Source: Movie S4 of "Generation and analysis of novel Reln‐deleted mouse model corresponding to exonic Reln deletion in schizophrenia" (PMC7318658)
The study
The authors used CRISPR/Cas9 to make C57BL/6J mice with a FLAG tag and stop codon inserted in exon 52 of Reln, modelled on an exonic RELN deletion in a patient with schizophrenia. Reelin is a large extracellular matrix protein involved in neuronal migration. They examined the mice's behaviour, brain histology and cultured cerebellar neurons.

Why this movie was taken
It belongs to a set of three genotypes (wild-type, heterozygous, homozygous) and shows the homozygous Reln-del culture. Cerebellar granule neurons from postnatal mice were prepared for reaggregation, a culture often used to study neuronal migration, and imaged with an IncuCyte Zoom. Single greyscale panel; no fluorescent marker is shown. Field 0.85 x 0.63 mm, scale bar 200 µm. The printed clock runs from day 0, 0:00 to day 5, 1:15, about 15 min per frame judging from the frame count; the paper's text describes a 3-day analysis.

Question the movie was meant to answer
In homozygous Reln-del cultures, how do the cell aggregates, individual cells and neurites behave over time?

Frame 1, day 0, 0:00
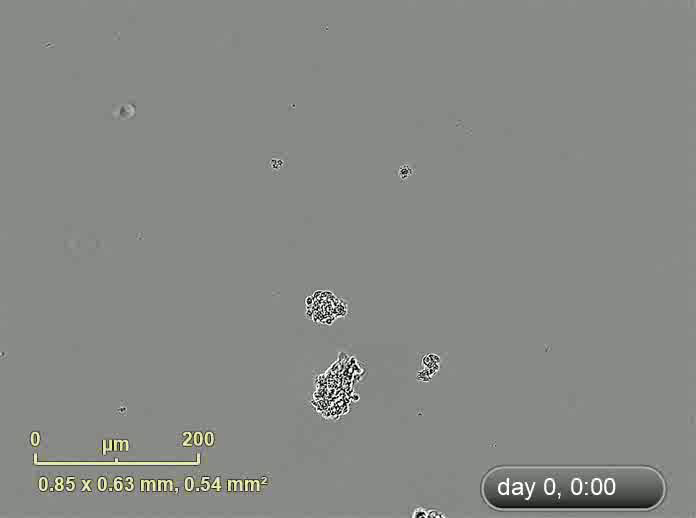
These are cerebellar granule neurons from a homozygous Reln-del mouse, clumped into reaggregates and just placed where they can attach and grow out. In the postnatal cerebellum, granule neurons extend axons, the future parallel fibres, and then move their cell bodies inward, largely along Bergmann glia. Reaggregates replay parts of this in the dish: cells adhere to one another, neurites grow onto the substrate, and somata leave the clump, often along those neurites. In the developing cerebellum, external granular layer neurons secrete Reelin, which acts on Purkinje cells through ApoER2 and VLDLR, then Dab1 (PMC2242849); how far granule neurons depend on it themselves is less clear. The stop codon in exon 52 should cut the protein off within its repeats, and in other work such truncated Reelin is made but not secreted (PMC6115412). So the culture probes how well the cells adhere, extend neurites and migrate without normal Reelin; any difference needs the wild-type movie for comparison.

At the start, the neurons are still held in compact clusters. Small, round, phase-bright-edged somata pack into one clump about 50 µm across and a more irregular one about 80 µm long, with a smaller group beside them, a few tiny clumps farther away and a third colony cut off by the field's lower edge. No neurites are resolved and the surrounding substrate is nearly empty, so outgrowth and dispersal have not visibly begun. Single cells bulging at the margins probably reflect loose adhesion after reaggregation rather than migration.

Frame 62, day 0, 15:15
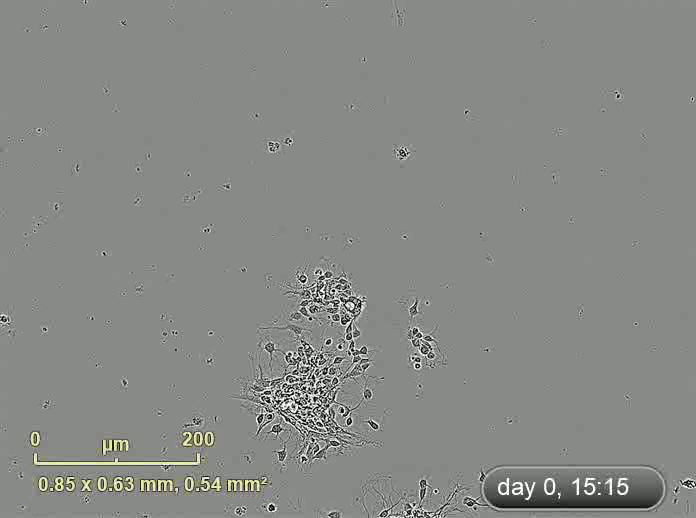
The mutant neurons have attached, sent out processes and begun leaving their clumps, so disrupting Reln does not block these first steps; whether speed or distance differs needs the wild-type movie. Adhesion comes first: by 2:30 the clump margins flatten and short processes probe the substrate, probably through actin-driven growth cones gripping it. From about 5:00 to 10:00 somata separate from the rim, many tapering into one or more neurites, and the large clump loosens into a spread colony.

Most somata remain within tens of micrometres of their clump, as if cell-cell adhesion and traction outward are still competing. One cell breaks free. At about 5:00 a spindle-shaped cell bridges the gap between the two main clumps; it then slips along the upper clump's edge and crawls off alone, ending beside the small side group about 80 µm from where it started, so isolated cells can migrate without a visible track. By 15:15 a chain of somata joins the two clumps, suggesting that others use neighbours or neurites. Long parallel processes now line the large colony's lower edge, either bundled neurites or elongated glia, which can't be told apart unlabelled. The small side group spreads late, and the tiniest clumps barely at all, perhaps from too few viable cells.

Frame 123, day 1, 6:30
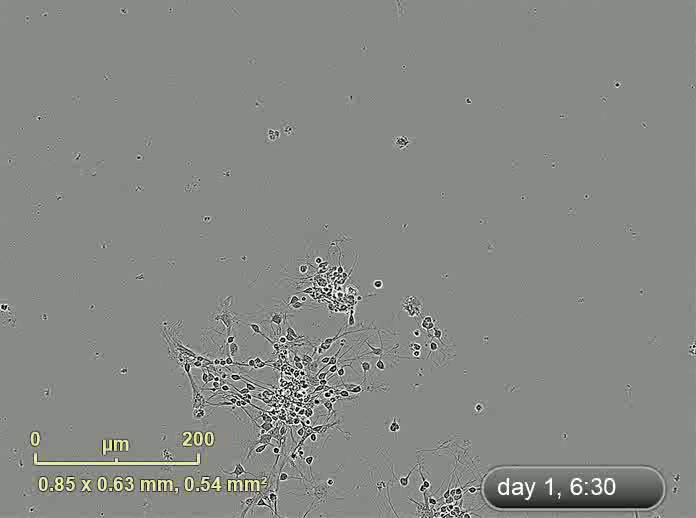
The large mutant colony keeps dispersing, changing from a packed sheet into an open network as somata spread along processes. By day 1, 1:30 streams of tapered somata lie along taut strands, and by 6:30 the side away from the small group reaches roughly 80-90 µm farther, ending in broad, fan-like processes. Curved edges strung between these tips suggest traction, probably actomyosin pulling against adhesions; the fans could belong to glia. A dense core persists, so cohesion still holds some cells.

The upper clump extends fine neurites but stays compact. Its soma chain to the large colony thins by about 23:00, so that bridge was transient. At the clump's edge a bright-edged cavity swells into a thin-walled bubble about 20 µm across by 6:00 and is gone by 6:15, as if a fluid-filled space or swollen cell had burst or emptied.

The wandering cell touches the small group at about 19:15, then turns back and nearly reaches the upper clump between 2:15 and 4:15. By 6:15 it rounds up and loses its processes: stress, detachment or division could explain this. Another lone cell below stalls and loses its long processes, perhaps for lack of neighbours. Neither establishes a Reelin-specific defect.

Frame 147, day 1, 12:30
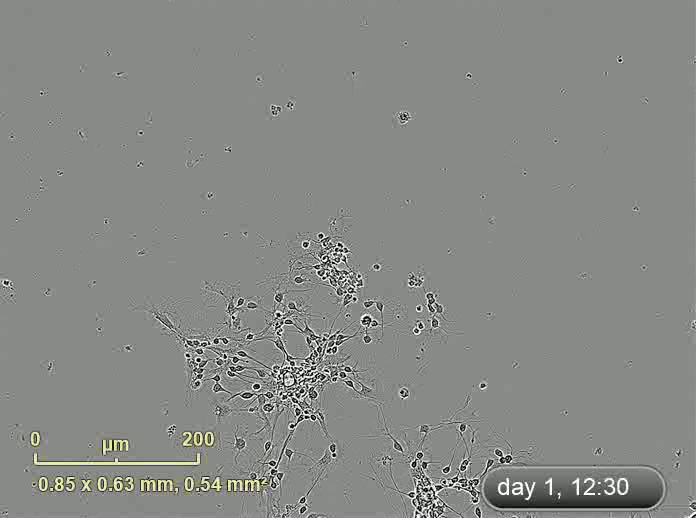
The mutant neurons are now reorganising their network as well as spreading. Within the large colony, a gap opens above the core from about 8:30 and widens by 10:30, while somata line up in cords around it. Probably neurites under tension and cell-cell adhesion gather cells into strands, so dispersal and re-clustering proceed together. The far-side fan extends only modestly, by roughly 25-35 µm.

The upper clump lengthens into a column toward the large colony, with fine processes crossing the remaining gap, so contact persists in thinner form. A third colony at the lower edge sends somata and neurites outward, and by 12:30 a thin strand carrying a soma appears to link it to the large colony. Field drift reveals more of this colony, so its apparent growth is partly exposure.

A phase-bright, rounded cell leaves the upper clump's edge around 7:30-8:30, from the spot where the bubble collapsed. It changes shape as it goes and settles against somata between the clump and the large colony. It could be a dying neuron or a motile, vacuolated cell such as microglia. The lone rounded cells stay round, favouring stress or detachment over division.

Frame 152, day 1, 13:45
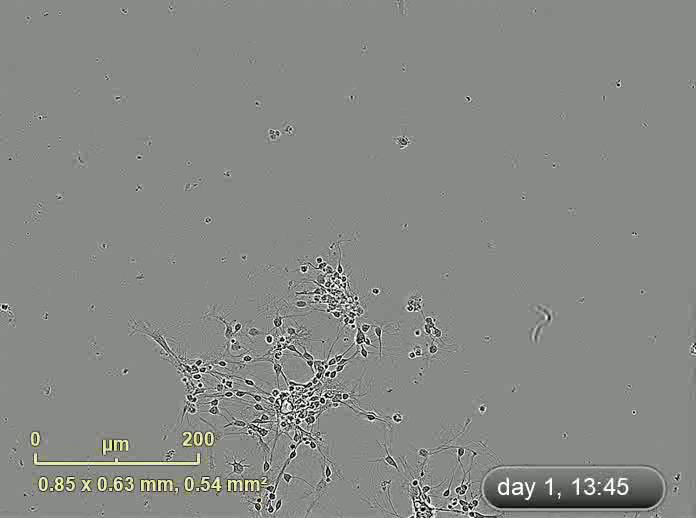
The mutant neurons keep remodelling contacts more than expanding the colony: at the large colony's edge nearest the third colony, a spindle-shaped soma moves roughly 25 µm outward along an existing process and ends beside a lone rounded cell. This fits soma translocation, in which the cell body follows a process laid down earlier, probably pulled by actomyosin and microtubule motors. The strand toward the third colony is no longer clearly continuous, so that link may have been lost or become too thin to resolve. Field drift carries this colony partly out of view, so its smaller visible area is not retraction.

At the upper clump's outer tip, a tapered soma emerges behind a long process, while most neighbours stay packed. The gap above the core persists, bordered by arcs of somata and neurites, suggesting stable tension.

The phase-bright cell beside the large colony apparently flattens and joins a small soma group by 13:30-13:45. If it is the same cell, this weakens my earlier suggestion that it was dying.

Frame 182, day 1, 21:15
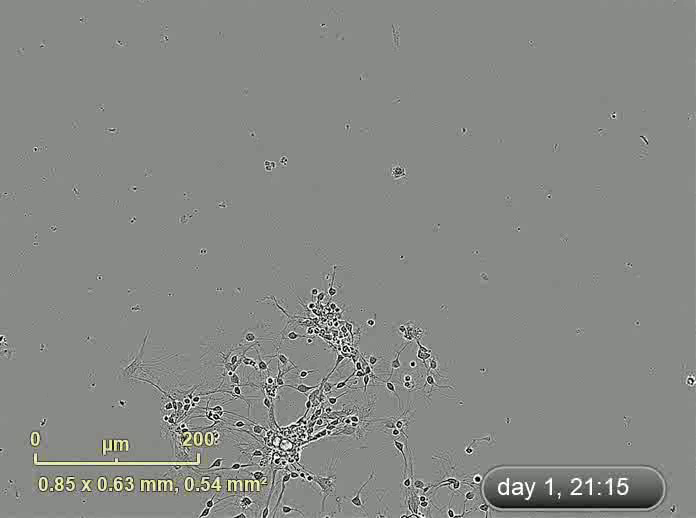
The mutant neurons are consolidating scattered contacts into tracks between clusters, while exploratory processes still come and go. A curved strand from the large colony toward the third colony is evident by 15:00, so the earlier apparent break was a brief loss or a resolution limit. Two somata sit near its bend at 17:30. The leading one then travels about 40 µm down the strand, mostly after 19:30 and at roughly 20 µm/h, to reach the third colony's edge by 21:15; the other stays near the bend. The strand is therefore a working migration path. By 20:00-21:15, tapered somata and processes also bridge toward the small side group.

The upper clump pushes out a thick process, roughly 60 µm long at 17:30, which shortens by 20:00 and is largely gone by 21:15. It probably failed to hold its adhesions or find a partner; its thickness fits either bundled neurites or glia. On the large colony's far side, the fan narrows into a spindle-shaped cell held by thin stalks by 20:45, so the fan was the front of a single cell, probably glial, that is pulling away.

Around the persistent gap, somata and neurites align into thicker cords converging on the core, consistent with bundling under tension. Rounded, bright bodies in the core, and a bubble in the upper clump that lasts about two hours, could be vacuolated or dying cells. None of this establishes a Reelin-specific defect.

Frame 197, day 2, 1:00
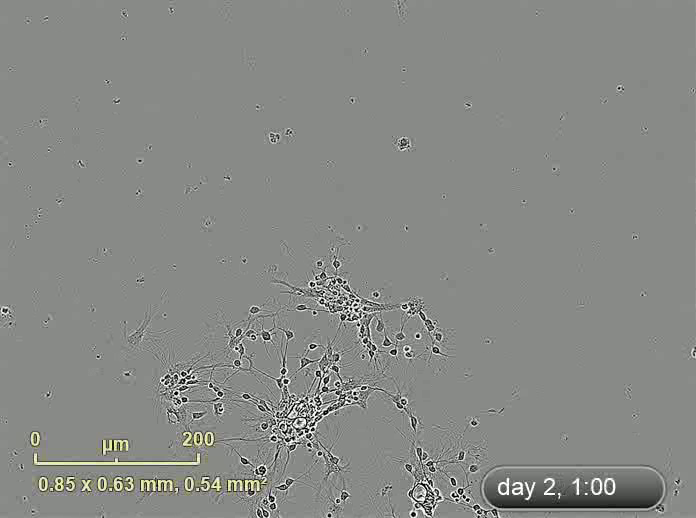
The mutant neurons are rerouting their network: the upper clump loses its main cord to the large colony and gains one to the small side group. The old cord, with its tapered somata, thins from about 22:00 and is no longer continuous by 23:00. Nearby somata then sit back on the large colony's side, with only fine neurites crossing. Adhesion probably failed under load, or neurites retracted. By 0:30 a process from the clump reaches the side group, and by 1:00 it is a taut strand roughly 60 µm long; it probably stabilised on contact, unlike the clump's earlier failed process.

As the old cord fails, the smooth-edged gap above the core also breaks up. Its border separates into individual strands and somata, while the core becomes broader and more open. The gap therefore did not reflect lasting stable tension, as I suggested.

The third-colony track carries two-way traffic. Its trailing spindle-shaped soma moves about 40 µm to the third colony by 23:30, then either it or a similar soma comes about 35 µm back toward the large colony by 1:00, both at roughly 20 µm/h. On the far side, the spindle-shaped cell's last stalks to the colony are lost around 23:45-0:30, leaving it isolated. These shifts show adaptable contacts, not a demonstrated Reelin defect.

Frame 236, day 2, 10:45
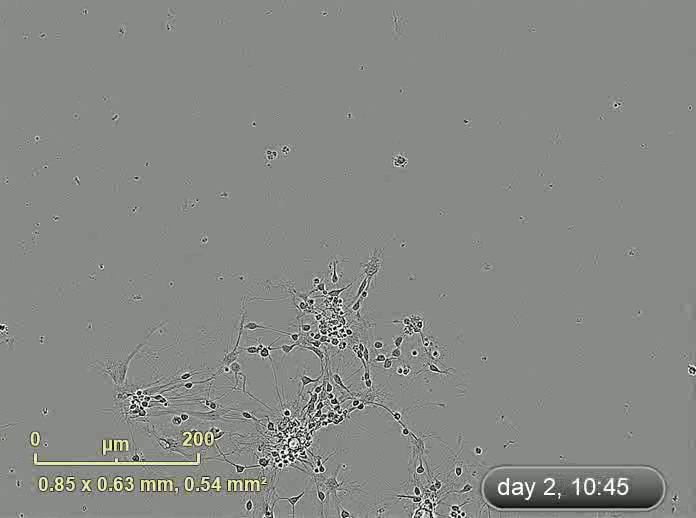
The mutant neurons reverse the last rerouting: the upper clump loses its strand to the small side group and rebuilds links to the large colony. The side-group strand still carries somata at 4:15 but is broken by 6:00, and the group's near end then gathers into a rounder knot, consistent with adhesion pulling cells together once tension drops. My suggestion that contact had stabilised this strand was wrong. Meanwhile, processes cross toward the large colony from 2:30, and by 10:45 two lines of somata span much of the gap.

A large, branched cell appears at the upper clump's edge by 6:00, then becomes a long spindle with a broad, fringed tip. It is probably glial, and granule somata line its base, so it may offer a track.

At the far side, the large colony's end cluster advances roughly 45 µm relative to debris while an isolated, spreading cell draws close to it, possibly by mutual traction. Outward movement thus continues without demonstrating a Reelin-specific effect.

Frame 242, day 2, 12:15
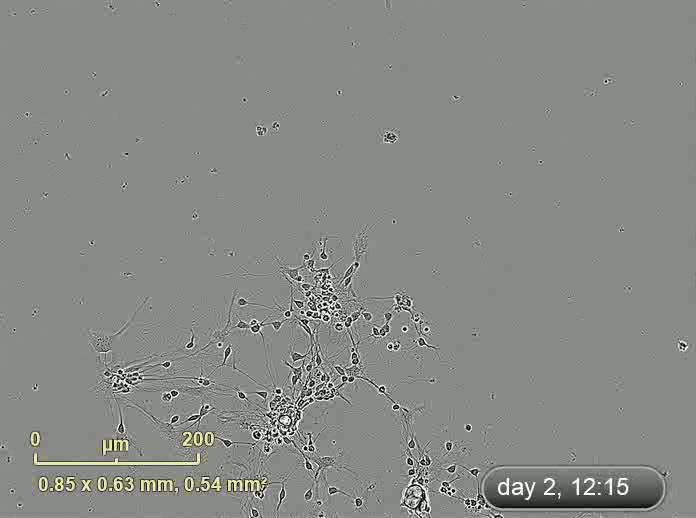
The mutant neurons keep using existing processes as tracks while the network holds its overall shape. In the gap between the upper clump and the large colony, a spindle-shaped soma moves about 20-25 µm away from the clump in 1.5 hours and ends tapered against the large colony's shoulder, where the third-colony track begins. This fits a cell body translocating behind a leading process, at roughly 15 µm/h, somewhat below the mean of about 27 µm/h reported for bipolar granule neurons leaving explants in another study (PMC8211449). On the far line linking clump and colony, the upper somata shift about 10-15 µm the opposite way, into the clump's edge, while the lower pair barely moves, so cells here travel in both directions.

By 12:15 a fine process again spans from the small side group to the upper clump, after the earlier strand broke. It carries no somata yet and may not last.

The spindle with the fringed tip stays put, its base still lined by somata. The far end cluster edges about 10 µm outward. Field drift exposes more of the third colony, including a large phase-bright body, so this is not new growth.

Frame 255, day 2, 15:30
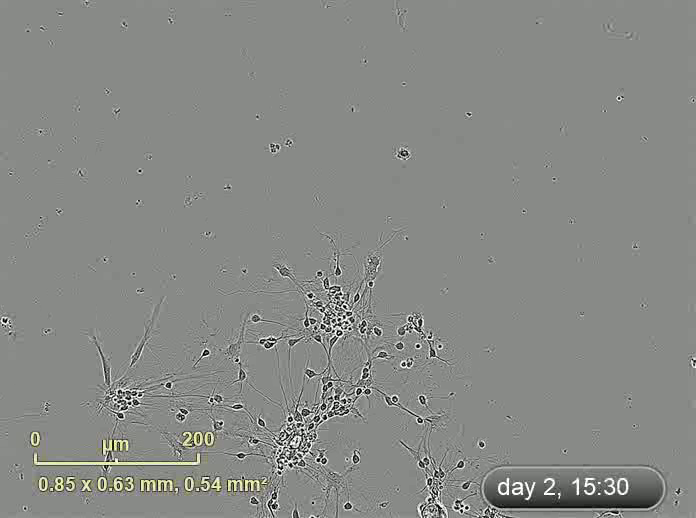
The mutant culture's most striking change is at the far-side end cluster, where one spreading cell apparently divides. It draws in its edges and condenses to a teardrop by 12:45; at 13:00-13:15 a cleft separates two bodies where there was one, the neck between them narrows at 13:30, and by 13:45 there are two separate cells. They lengthen into a V and are two clear spindles by 15:30. Condensing and splitting within about an hour fits mitosis of a glial or progenitor cell, since granule neurons that have begun migrating no longer divide; without a nuclear label, a hidden second cell cannot be fully excluded.

Between the upper clump and large colony, neurites concentrate into a narrow, mostly soma-free central cord, while the side strand nearer the small group thins to faint arcs. Tension and bundling probably favour one path. The fine process to the small group is no longer clear either, so it too was probably transient.

Outward movement continues: a tapered cell at the clump's outer edge advances about 25-40 µm, the fringed spindle sends out finer processes, and the leading soma on the third-colony track gains about 12 µm.

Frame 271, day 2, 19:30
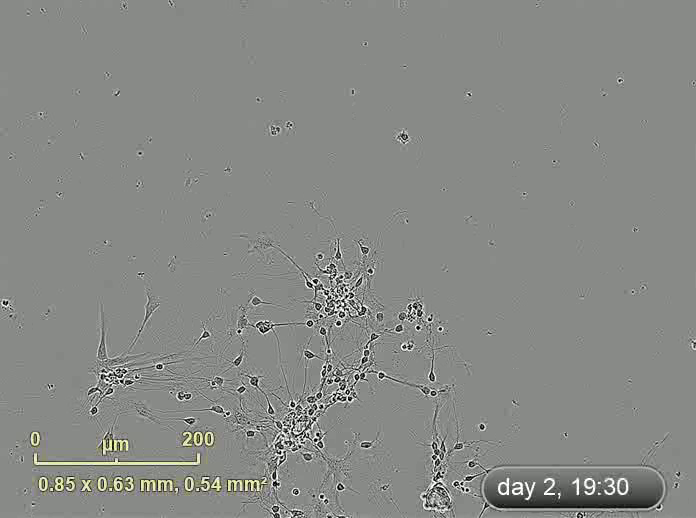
The mutant neurons are refilling and tightening tracks they had thinned. Between the upper clump and the large colony, somata now sit in the formerly soma-free central cord, while others line the side strand nearer the small group, so my suggestion that tension favours one path does not hold. The three-soma knot beside the clump gains a straighter, thicker cord as the soma between them moves roughly 20 µm to the clump's edge, consistent with neurite bundling under tension.

Toward the third colony, the track also straightens. At its outer end, a tapered soma extends a long process toward the small group, probably making a junction among all three.

Outward migration continues. At the clump's outer edge, a tapered cell flattens into a fan that advances about 30 µm, trailing a taut process. At the far end, the two spindles behave independently, as separate daughter cells would: one stays anchored at the end cluster while the other's body moves roughly 30-45 µm outward along its own process, suggesting translocation within it. Nearby somata also begin leaving the end cluster.

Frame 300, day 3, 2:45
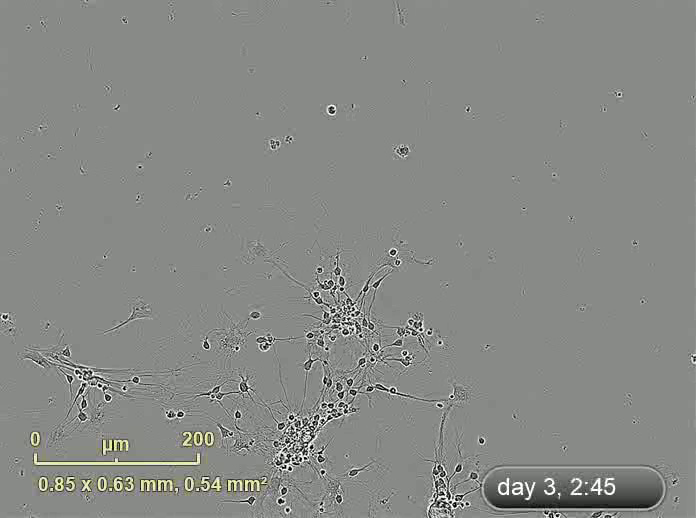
The mutant neurons keep dispersing at the margins while pulling back together in the interior. The soma making the supposed three-way junction retreats about 35 µm to the small group by 20:45, probably recoiling after its process lost adhesion, so that junction was transient. By day 3, 2:45, other somata and processes link the small group to the main network, while a broad fan occupies the still-taut third-colony track's end.

At the upper clump's outer edge, tapered somata line up behind long processes that lead to two rounder somata, forming a stream by 1:30. This fits migration along shared tracks.

On the far side, one spindle folds down onto the end cluster and flattens by 22:15 into a broad fan, which then leads the cluster roughly 30 µm outward; a single cell thus switches from a thin spindle to a spread front, as glia can. The other spindle keeps a curved trailing process until about 1:30, then separates and shortens, consistent with rear release. Meanwhile the large colony's core looks rounder and more tightly packed, suggesting renewed cohesion.

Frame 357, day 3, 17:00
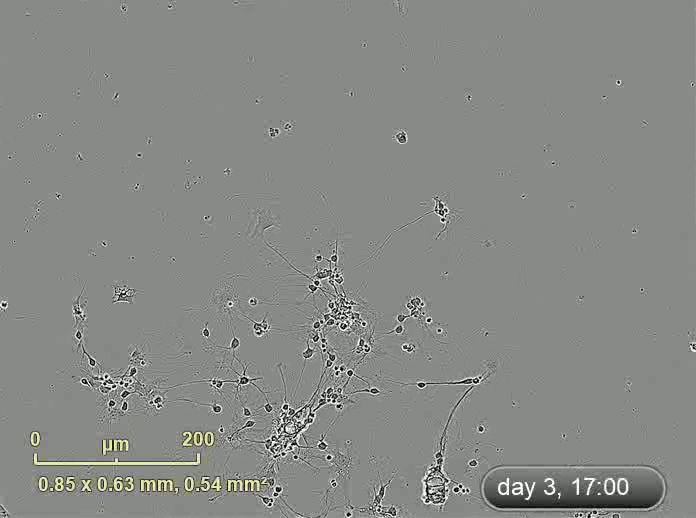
The mutant neurons still send cells outward as a group, while other links fail under tension. At the upper clump's outer edge, the tapered somata reach the two rounder ones by about 10:00. The resulting satellite then advances, ending about 70 µm beyond the earlier tip and trailing thin, curved processes that reach back toward the clump. Successive translocation along shared tracks, perhaps led by a glial cell, would produce this. On the clump's other side, the three-soma knot loses its cord by 5:45 and is left isolated.

On the far side, the end cluster recoils roughly 50 µm inward by 5:00 while its leading cells keep going, stretching a strand between them. The strand's outer end pulls back after 12:15, probably as adhesions release, leaving a chain of somata swung upward.

The third-colony track carries its leading somata outward, but its link to the large colony thins. Between about 14:00 and 17:00 the rearmost, spindle-shaped soma leaves the others and travels roughly 50 µm back toward the large colony, so the track still works in both directions. The large colony's core becomes elongated, so the rounding I read as renewed cohesion did not last. Bright-edged cavities persist there and in the compacting third colony, possibly vacuolated or dying cells. Without the wild-type movie, none of this is attributable to Reelin.

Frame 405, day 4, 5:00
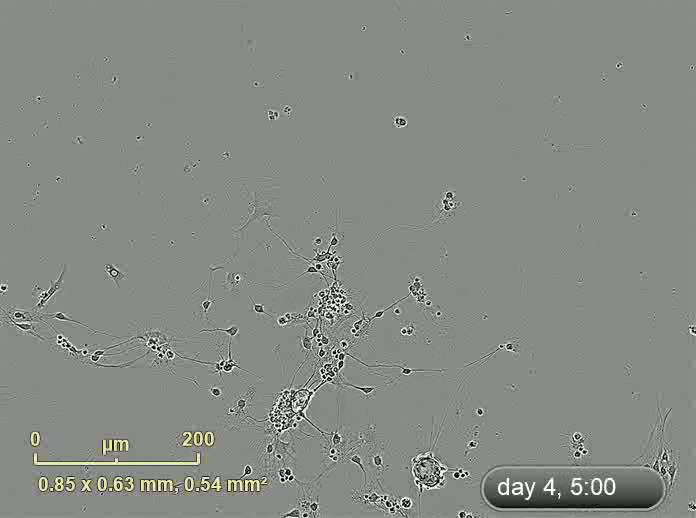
The mutant neurons now pull inward at their hubs as unstable links break. The third colony's cord slides to a T-junction on its track by 21:00 and pulls taut. The soma at the junction then leaves the track and runs down the cord, covering nearly 100 µm by 1:00 to join the colony, while the thread left above it thins and parts between about 23:00 and 0:00. At close to 30 µm/h this could be translocation, elastic recoil or both. The colony compacts into a ball around a large bright-edged cavity with only fine processes left. This fits contractile tension and cell-cell adhesion outcompeting substrate grip. The returning spindle-shaped soma helps renew the track's link to the large colony, clear again at 21:00; it survives the break, thinner and slacker.

The upper clump and the large colony's core also become denser, while a tapered soma and taut process join the clump to the small group by 5:00. Outward spread now continues mainly on the far side, where the raised chain folds back, then spindles and somata reach about 70 µm farther. The satellite shifts back and forth with little net advance. The cavities could mark dying, vacuolated or sealed-in regions.

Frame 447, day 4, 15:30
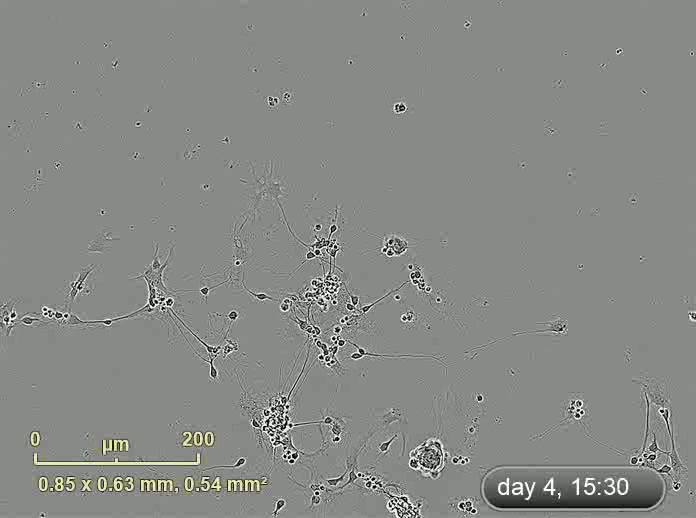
The mutant colonies are separating into hubs held by taut cords, while outlying cells stay highly mobile. The large colony's core pulls away from the somata below the upper clump, increasing their distance from its centre from roughly 65 to 100 µm and drawing the broad connection into one or two straight, mostly soma-free neurite bundles. Its bright-edged cavity shrinks and is gone by 8:30, favouring a transient enclosed space over a lasting dead zone; the third colony's cavity persists.

On what is left of the third-colony track, the lead cell advances about 60 µm farther out with a long tail. The soma behind it slides a similar distance the other way, back to the somata beneath the upper clump, probably because tension dropped when the cord to the third colony failed.

The satellite, which had travelled outward from the upper clump, turns back and moves as a unit toward the small side group, mainly between 10:15 and 13:45, at roughly 20 µm/h. A broad, curved lamella forms on one side of its somata, so a motile glial cell may carry them. The far-side chain straightens, and its inner hub raises new spindle-shaped processes. Strong motility persists without normal Reelin.

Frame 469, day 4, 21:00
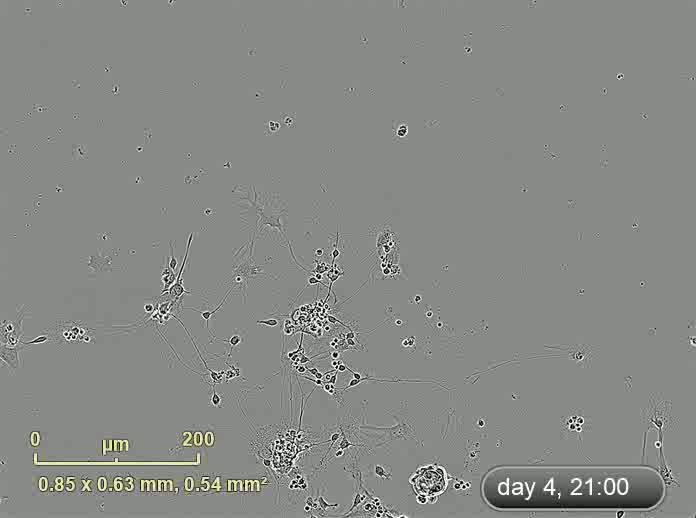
The mutant neurons regroup through merging and breakage. The returning satellite loosens from a ball at about 16:30, and a broad fringe appears by 17:15. It then gathers in several somata of the small side group, and by 19:15-20:00 the two form one elongated cluster. This supports a glial carrier, though unlabelled cells can't prove it. Round somata left behind probably lost their grip. The strand from the upper clump to the side group is lost around 18:15-19:15, and only a fine process reaches the merged cluster by 21:00.

On the far side, a lone spindle-shaped cell apparently docks at the inner hub by about 18:15, and the hub then raises a process about 75 µm long. Its soma-bearing link to the outer chain thins to faint fibres as the chain's somata cluster.

Beneath the upper clump, somata separate into an arc around an opening gap, while parallel neurites still tether them to the large colony's core, whose fringe broadens. Contractile rearrangement thus continues without establishing a Reelin-specific defect.

